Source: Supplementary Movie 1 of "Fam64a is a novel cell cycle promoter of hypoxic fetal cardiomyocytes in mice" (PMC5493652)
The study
The authors isolate heart muscle cells from the ventricles of late-embryonic mice, keep them in low oxygen (2-3%, to mimic the womb) or in ambient oxygen (21%), and ask how oxygen affects their proliferation and which genes are involved.

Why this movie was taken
It is one of the example recordings of cells both isolated and cultured in low oxygen, made so that single cells could be watched directly instead of relying on cell cycle markers. The cells are untransduced and unstained; this is phase contrast in grey, with no fluorescent marker. The related figure uses embryonic day 16 cells; the stage is not stated separately for this movie. Single panel, a small field around one cell. One frame every 10 min, 63 frames. The printed number is time in minutes, from -100 to 520; zero is a reference point chosen by the authors, so earlier frames are negative. Scale bar 30 µm.

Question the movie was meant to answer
What does a single fetal cardiomyocyte kept in low oxygen do over about 10 hours: does its shape change, does it divide, and if so, how far does division go?

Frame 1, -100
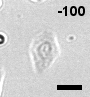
The cell is a fetal ventricular cardiomyocyte, taken from the muscle wall of the heart and now living alone on a flat substrate. Before birth, such cells are known both to contract and to divide: they must partly dismantle their sarcomeres, round up, separate their chromosomes and pinch in two. Around birth, mouse cardiomyocytes largely lose this ability, and many copy their DNA and split the nucleus without splitting the cell, becoming binucleate. The rise in oxygen after birth is one proposed trigger, so a cell kept at 2-3% oxygen tests whether womb-like conditions let division run through to two separate daughters. Cell cycle markers alone cannot settle that, because they also appear in cells that fail cytokinesis.

At this point the cell appears to be in interphase. It is spread and anchored, about 35 by 50 µm, with straight edges running between pointed corners, as expected of a cell under tension between adhesions. A single oval nucleus still has a visible outline, with darker internal structure that is probably nucleolar, so there is no sign of chromosome condensation or rounding. Its position within interphase, and whether it is beating, cannot be judged from one unlabelled frame; nor does morphology alone prove its cardiomyocyte identity.

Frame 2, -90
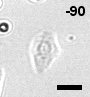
The cardiomyocyte remains in interphase, spread and anchored, with no step toward division in these 10 minutes. Its pointed corners stay in nearly the same places and its edges still run fairly straight between them, so its adhesions are holding and the cytoskeleton is still pulling against them. The nucleus keeps a visible oval outline around darker internal structure. The texture around and below it has rearranged slightly, probably through organelle movement or a small contraction caught at a different phase, since one frame every 10 minutes cannot resolve beating.

The cell's margin looks brighter only because the whole frame is brighter; against its surroundings the edge is unchanged, so the cell has not thickened. Mitotic rounding would need the corners to retract and the nuclear outline to disappear.

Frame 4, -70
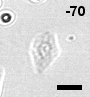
The cardiomyocyte is still in interphase and anchored 20 minutes later. Its upper and lower tips have held their places, so the adhesions there are intact, and its margin shows no thickening that would suggest early rounding.

The interior is what keeps changing: the granular cytoplasm around and below the nucleus has a different pattern in each frame, probably from organelles being moved and from contractions caught at different phases. The nucleus still has a partial outline, less even than before, around a dark, probably nucleolar body. That outline could be fading as prophase approaches, but overlying granules would blur it equally well, and I see no condensed chromosomes. The side corner has softened slightly and the edge below it has become straighter, a small local adjustment of adhesion or cortical tension rather than a general retraction.

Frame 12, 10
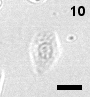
The cardiomyocyte is still in interphase, or at most very early prophase, 80 minutes on. The nucleus now has a nearly complete, rounder outline enclosing several dark bodies, so the envelope is probably intact. That weakens my earlier suggestion that the outline was fading toward prophase; overlying granules more likely blurred it. The dark bodies are probably nucleoli, although early chromatin condensation could also look patchy, and without a DNA stain I cannot separate the two.

The cell keeps its spread, tapered form, but its margin is active: the edge between the side corner and the lower tip became ragged and indented by -40, then filled out again by -30. This was probably a brief local loss of adhesion or protrusion followed by re-spreading, not mitotic retraction, because the tips held. The side corner is now blunter and the halo softer, so the cell is not yet thickening. The authors' zero passed without an obvious transition.

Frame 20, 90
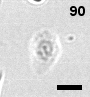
The cardiomyocyte is still in interphase or, at the latest, early prophase, but between 30 and 40 it changes state: its contents crowd around the nucleus and its centre probably thickens. The perinuclear region becomes almost twice as dark against the surroundings in that single step and stays so to 90, while the bright borders along both flanks widen. A particle stuck beside the cell stays equally sharp, so this is not a focus change, and 50 minutes is too long for one contraction. Organelles are probably packing against the envelope; chromatin starting to condense could add to it. The cytoplasm toward the lower tip pales gradually over the same period, as expected if material leaves it for the centre.

The cell has not begun to round up. Its lower tip and side corner stay extended, and the corner sharpens around 40 and blunts again by 50, which looks like ongoing adjustment of the edge. The upper end has become a smoother dome. A dark central body, probably a nucleolus, stays recognisable through most of the interval, and much of the nuclear rim persists, which argues against late prophase, when nucleoli and then the envelope normally disassemble.

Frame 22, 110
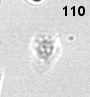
The cardiomyocyte is still gathering its contents toward the centre, as it has since about 40, and now draws them from the upper dome as well, which plausibly fits preparation for mitosis. At 100 the nuclear region looks smaller and rounder, with coarse dark clumps. By 110 its smooth rim is broken up and dark material and bright, vacuole-like spots crowd around it, while the granular cytoplasm has drawn down from the upper dome. A second bright border now separates this thicker core from the thin margin on the side-corner flank, so the cell body is probably thickening centrally while its edge stays stuck down.

Condensing chromatin and a weakening envelope in prophase could produce this, but organelles collecting over the nucleus would also hide the rim. A dark central body, possibly a nucleolus, still seems present, so I would not call envelope breakdown. The lower tip and side corner remain extended, so full mitotic rounding has not begun. Continued retraction would support mitosis; re-spreading would argue against it.

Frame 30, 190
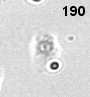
The cardiomyocyte has still not entered mitosis. A dark central body, probably a nucleolus, with clear zones on either side inside a dark surrounding ring, stays recognisable through most of these 80 minutes and is distinct at 190. Nucleoli and the envelope would normally be lost well within that time if prophase were under way, so the broken rim at 110 was more likely granules lying over the nucleus than envelope breakdown.

The gathering of contents has lasted, however. Organelles stay concentrated around the nucleus while the lower part of the cell is pale and thin, and the bright borders along both flanks of the core have broadened, suggesting that the centre is thicker. This could be slow preparation for rounding or simply cytoplasmic redistribution; the flanks remain spread.

The round, refractile body at the lower flank is not a daughter: it appears away from the cell at 160 and lies against it by 180. It is probably a loose, rounded or dying cell, and it now hides part of the lower edge, so retraction there cannot be judged.

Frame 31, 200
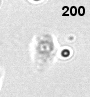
The cardiomyocyte is probably still in interphase, or at most early prophase, and its contents remain gathered: the perinuclear region is as dark as at 190. Some granules and small bright spots are visible again between the nucleus and the lower tip, where the cytoplasm was pale, but similar granules came and went there at 120 to 150, so this is probably local organelle traffic rather than dispersal from the centre. The dark central body, probably a nucleolus, still sits in a clear zone inside a dark perinuclear ring, which argues against late prophase or envelope breakdown.

The round cell or body has moved about 20 µm, from the lower flank up to the side corner, without visibly dragging the cardiomyocyte's edge. It is therefore loosely attached at most, which supports the earlier view that it is not a daughter. Its departure shows that the lower flank still tapers to the tip, so that region has not rounded up. The side corner is now the part obscured. The bright flanks persist, so the centre may still be thicker than before.

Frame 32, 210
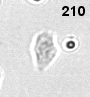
The cardiomyocyte changes more in these 10 minutes than in any recent interval, and may be thickening as it leaves interphase. A sharp bright halo now follows nearly its whole margin, and granular cytoplasm reaches out to the side corner instead of stopping at a central core. Its edge has therefore probably become steeper, as when thin, flat margins are drawn up. The loose round body and the neighbour above look as sharp as before, so a focus shift is a less likely cause.

The perinuclear ring and the dark central body, probably a nucleolus, are no longer recognisable; coarse dark strands are scattered through the cell instead. Nucleolar loss and envelope breakdown could do this abruptly, but overlying organelles or a contraction could also hide the nucleus, and the rim lost at 110 came back. I see no chromosome plate. The lower tip and side corner remain extended, so rounding is at most beginning. The round body has now detached from the corner, confirming that it is separate.

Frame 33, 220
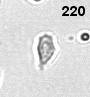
The cardiomyocyte is now drawing itself in and thickening, probably the start of mitotic rounding. Its main body is about a fifth shorter and somewhat narrower than 10 minutes ago, with a dark rim and a wider bright halo, so its edges have steepened on all sides. The upper dome and both flanks have moved inward, and the lower tip has shrunk to a thin stub that still reaches almost to its old position. That stub is probably cytoplasm or retraction fibres left at an old adhesion. In other dividing cells, adhesions are released as the actomyosin cortex stiffens and pressure rises, making room for the spindle.

This strengthens the reading at 210, but the cell is still tapered. A dark arch encloses a pale, elongated centre; whether it marks a remaining nuclear border or organelles is unclear, and no chromosome plate is visible. A sustained contraction or stress-driven detachment could also shrink the cell; further rounding followed by a plate would favour mitosis.

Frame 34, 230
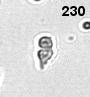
The cardiomyocyte is now in cytokinesis, with a cleavage furrow splitting it across its long axis into two similar-sized daughters within 10 minutes. Each half has its own dark, curved border facing the other across a pale waist. Such a cut is normally made by an actomyosin ring assembled midway between separating chromosomes. The dark bar in the upper half, roughly parallel to the furrow, and the dark patch in the lower half could be the two chromosome sets, though this is unproven without a DNA stain.

This rules out simple contraction or detachment and corrects my reading at 220: the cell was probably already near metaphase or anaphase, not just starting to round. Disappearance of the probable nucleolus at 210 fits mitotic entry around then. The cell never became a full sphere; the lower daughter still tapers into a stalk at the old adhesion.

Grey material still spans the waist, so the daughters are probably connected. The furrow could yet regress, leaving a binucleate cell.

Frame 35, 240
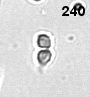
The furrow has closed almost completely, so the daughters are now probably joined only by a narrow bridge. The grey material that spanned the whole waist at 230 has shrunk to a small link on the side-corner flank, with a bright gap across the rest. The link's off-centre position suggests that the actomyosin ring closed unevenly, further from the opposite flank. In other cells the ring constricts around the leftover spindle microtubules to leave a midbody, which is cut later at abscission. The halo may hide finer connections, so I would not call the daughters separate yet, but regression now looks less likely.

Both daughters have become compact and similar in size, each with a continuous dark border. The lower one has drawn in most of its stalk, leaving a faint smear that is probably residual cytoplasm or retraction fibres at the old adhesion. The upper daughter's dark bar has given way to a smaller patch; chromosomes may be regrouping or decondensing in telophase, but no nuclear envelope is visible.

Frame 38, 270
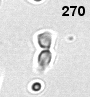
Both daughters are starting to re-spread, each from the pole facing away from its sister, as expected of cells leaving mitosis. The lower daughter moves first: its end broadens and extends into the faint stalk from 250, and by 270 it is drawn out toward the old adhesion. The smear there was therefore probably a surviving attachment rather than just residue. The upper daughter follows from 260, its outer edge losing its dark border and flattening toward the side-corner flank. In other cells, cortical tension falls after mitosis and daughters re-spread along retraction fibres into the mother's footprint (PMC7614879).

The inner ends stay rounded and dark-bordered, but the link between them does not keep thinning: it widens from about 5 µm at 240 to about 8 µm by 250 to 270, while its darkest part stays toward the side-corner flank. The furrow may have slackened slightly, or the inner ends are being pressed together around a bridge; the dark borders favour the second. Abscission is not shown. Neither daughter shows a clear nuclear outline; the lower one's dark patch near its tail could be chromatin or organelles.

The round body below the lower daughter at 270 has drifted in and is not a division product.

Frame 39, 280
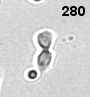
The daughters are in closer contact at their inner ends, and the connection between them looks darker and more central than the off-centre link at 270, though hardly wider. Dark material now fills about half the waist, and the upper daughter's inner end tapers into it. The furrow could be slackening, but each daughter still has a dark curved border across its inner end. More probably, the two cells are being drawn or pressed together around a persisting bridge, as often happens in other cells when cortical tension falls after mitosis. Regression therefore stays open, and abscission is still not shown.

Re-spreading is uneven. The upper daughter keeps its broad, softer outer end. The lower one's tail looks shorter and its flanks more sharply bordered, but its end has broadened behind the tail, so its advance toward the old adhesion has stalled rather than reversed. Its dark patch is more compact, but still could be chromatin or organelles; neither nucleus is clearly outlined. The loose round body now lies beside the tail, hiding part of that edge.

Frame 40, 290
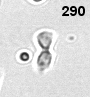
The daughters remain separated by the furrow but linked by a bridge, and the waist looks slightly more pinched than at 280. A pale gap has reopened on one side, leaving grey material mainly on the flank toward which the upper daughter is spreading, while each inner end keeps its own dark border. This favours two cells pressed together around a persisting bridge over a slackening furrow. An hour after the furrow appeared, regression looks less likely, but abscission is still not shown.

Re-spreading continues slowly at the outer poles. The upper daughter's outer end is broader and more angular, and the lower one's tail again reaches toward the old adhesion as a thin, faint extension containing a dark granule. The stall I noted at 280 was therefore brief, or partly an effect of the round body's halo. That body has now moved up beside the lower daughter without dragging the tail. The lower daughter's dark patch persists, but neither nucleus is clearly outlined.

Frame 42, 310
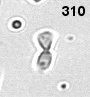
The daughters are still held together at a narrow waist 80 minutes after the furrow appeared, with no sign of regression. At 300 their dark inner borders face each other across a paler neck; by 310 the neck looks greyer and the upper daughter tapers into it more sharply, like a funnel. A persisting bridge under slight tension would explain this, but two tightly touching cells could look similar, so abscission is still not shown.

Re-spreading is lopsided and slow. The upper daughter keeps its broad outer end, and its halo at the outer corner reaches a little further toward the side it is spreading to. The lower daughter broadens instead of lengthening: its tail shortens by 300 as the body behind it fills out, and by 310 its end is rounded, leaving a faint smear. That smear still ends close to the mother's old tip, so the attachment there persists, but the cell has not yet spread firmly onto it. Its dark patch persists, but neither nucleus is clearly outlined.

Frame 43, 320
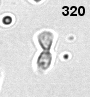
The daughters barely change in these 10 minutes and stay paired at a stable, narrow waist, 90 minutes after the furrow appeared. The neck is paler again, as at 300, with each daughter's dark border facing the other across it, so the greyer neck at 310 was probably fluctuation rather than a change in the bridge. The furrow is holding, which argues further against regression, but a thin midbody bridge and simple contact between separated cells would still look alike here.

Re-spreading has paused. The upper daughter's outer end is softer and rounder, and the corner that reached outward at 310 has drawn back slightly, so that advance was not sustained. The lower daughter keeps its rounded end and only a faint smear toward the old adhesion. Both probably still have weak, changeable adhesions. The lower daughter's dark patch persists, and neither nucleus is clearly outlined. The loose bodies drift past without moving either daughter.

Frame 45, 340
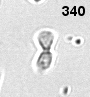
The daughters hold their paired shape for another 20 minutes, so the system is in a slow post-mitotic phase. The waist stays narrow, with a pale neck between two dark borders, 110 minutes after the furrow appeared. The furrow is no longer changing measurably, which further favours lasting partition of the cytoplasm over regression. In other cells a midbody can persist for hours before abscission, so a stable neck fits an uncut bridge, but two separated cells still touching would look the same.

Neither daughter gains ground. The upper one keeps its funnel shape and broad outer end, and the lower one still has only a faint smear toward the old adhesion, so adhesions are probably still weak. Only their contents shift: dark granules stand out in the upper daughter at 330 and blend in again by 340, probably organelle movement or a small focus change. The lower daughter's dark patch persists beside a brighter zone, but neither nucleus has a clear outline, so nuclear reassembly cannot be judged.

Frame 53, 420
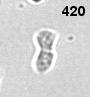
The daughters have resumed spreading and are flattening together, and from 400 a cleft opens between them. Until about 370 they keep their narrow waist, 8 to 10 µm wide; from 380 their dark borders soften, their halos thin and granules and bright spots become visible inside, as expected when rounded cells become thinner. The upper daughter pushes out an angular outer corner, while the lower one's end fills in where only a faint smear lay. Their adhesions are therefore probably strengthening as post-mitotic cortical tension falls.

Their inner ends also broaden, so the waist is clearly wider by 420. This could suggest furrow regression, but the bright cleft replaces the pale neck at 400 and still separates most of the interface at 420, favouring two cells widening their contact. It opens through the middle and toward the side-corner flank, where the dark link lay earlier, leaving the clearest grey strip on the opposite flank and only a fainter one at its near end. The strip is therefore not simply the early link persisting: a bridge there may have been cut or moved, or overlapping edges now hide it. Adherent human fibroblasts normally complete abscission in 2 to 3 hours (PMC5823655), so separation by now is plausible but unproven. Neither nucleus is clearly outlined.

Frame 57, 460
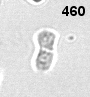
The daughters are consolidating as two cells that lie flat against each other, and the boundary between them is becoming more complete. The bright cleft, patchy at 420, is nearly continuous by 450 to 460 and opens onto the flank below the upper daughter's outer corner, with a straighter inner edge on each side. The waist stays broad, so the cells are probably widening their contact rather than refusing, and 230 minutes after the furrow appeared regression looks less likely still. Only a thin grey strand persists on the opposite flank; it could be a residual bridge or overlapping edges, so abscission remains unproven.

Net spreading is small: the upper daughter's corner alternates between angular and round, while the lower one's end becomes blunter. Inside the lower daughter, a pale oval zone around a dark body becomes clearer by 460. This may be a re-formed nucleus with a nucleolus, as expected in early interphase, but vacuoles and granules could mimic it. The upper daughter's bright, ringed spot looks more like a vacuole.

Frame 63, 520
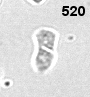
The two daughters end the recording as a stable, flattened pair, with the boundary between them still sharpening 290 minutes after the furrow appeared. The cleft is briefly patchy at 490, then becomes straight and more oblique by 520, with a distinct border on each side, as expected if two separate cortices face each other. Furrow regression is therefore unlikely within this recording. A grey strip still joins them on the flank opposite the cleft's opening and has not narrowed, so a residual bridge or overlapping edges remain possible and abscission is not proven.

Spreading is slight: the upper daughter's outer end broadens, while the lower one's end tapers by 510 and partly blunts again. Its pale oval with a dark body does not persist, weakening my suggestion of a re-formed nucleus; bright spots in both cells also shift, more like vacuoles or organelles.

This cell thus rounded partially, furrowed within about 10 minutes and formed two similar daughters in low oxygen. One cell cannot show that oxygen was the cause.

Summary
Cell division requires a spread cell to loosen its adhesions, stiffen its cortex, separate its chromosomes and close an actomyosin ring between them. This cell, identified as a fetal ventricular cardiomyocyte by its source rather than a marker, stayed anchored in interphase, or at most early prophase, from -100 to about 200. Its contents gathered abruptly around the nucleus between 30 and 40 and stayed there through 200. At 210 its probable nucleolus was no longer recognisable and its margin thickened; by 220 it had drawn in, without ever becoming a full sphere. A furrow divided it at 230 and had nearly closed by 240, leaving two similar-sized daughters. They re-spread slowly and unevenly from 250, with their inner ends pressed together at a narrow waist until about 370. From 380 they flattened and broadened their contact, probably as cortical tension fell and adhesions strengthened, and from 400 a cleft opened between them. By 520 it was straight and separated most of the pair, though a grey strip still joined one flank. Chromosomes, sarcomeres and the contractile ring were not directly visible.

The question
The movie answers this partly. Shape change and division are clear: the cell is spread and tapered at -100 and 110, split by a furrow at 230, a narrow-waisted pair at 310, and a flattened pair with a cleft at 520. Division therefore went through cytokinesis to two similar daughters, and the pair did not return to one cell in 290 minutes, arguing against a binucleate outcome within the recording. The waist did widen, from about 5 to 8 µm soon after closure and again from 380, but a border and then a cleft stayed between the daughters. Final separation is not shown, because the strip at 520 could be a bridge or overlapping edges. One nucleus per daughter is likely but unproven. A companion fetal cardiomyocyte carrying a nuclear Fam64a reporter lost its nuclear signal as it drew in, about 40 minutes before its furrow, and its daughters also stayed in contact. That fits the order here, from 210 to 230. One cell without a 21% oxygen comparison cannot show an oxygen effect.

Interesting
First, the pair at 520 again spans about 50 µm, the mother's original length, but is narrower, and the lower daughter's faint tip stayed within a few micrometres of the mother's tip throughout. Surviving adhesions or retraction fibres may guide re-spreading, as in other cells (PMC7614879). I am moderately sure of the pattern, less of the cause; imaging a membrane label and paxillin, or using patterned substrates, would test it.

Second, the link left by the furrow at 240 lay on the side-corner flank, but the cleft at 400 opened through that region and left its grey strip on the opposite flank. The strip is thus not simply the early link persisting; an early bridge may have been cut or moved, or the strip may be a new contact. My confidence is moderate in the switch and low in its cause; labelling the midbody and N-cadherin, with photoactivated GFP to test cytoplasmic exchange, would distinguish these.

Third, contents crowded around the nucleus in one 10-minute step about 190 minutes before the furrow and did not disperse until the cell thickened and drew in. This could reflect myofibril or organelle rearrangement in G2, slow preparation for mitosis, or an unrelated change. I am confident of the step but not of its meaning; live sarcomere, mitochondrial and DNA reporters in dividing and non-dividing cells would show whether it predicts mitosis.

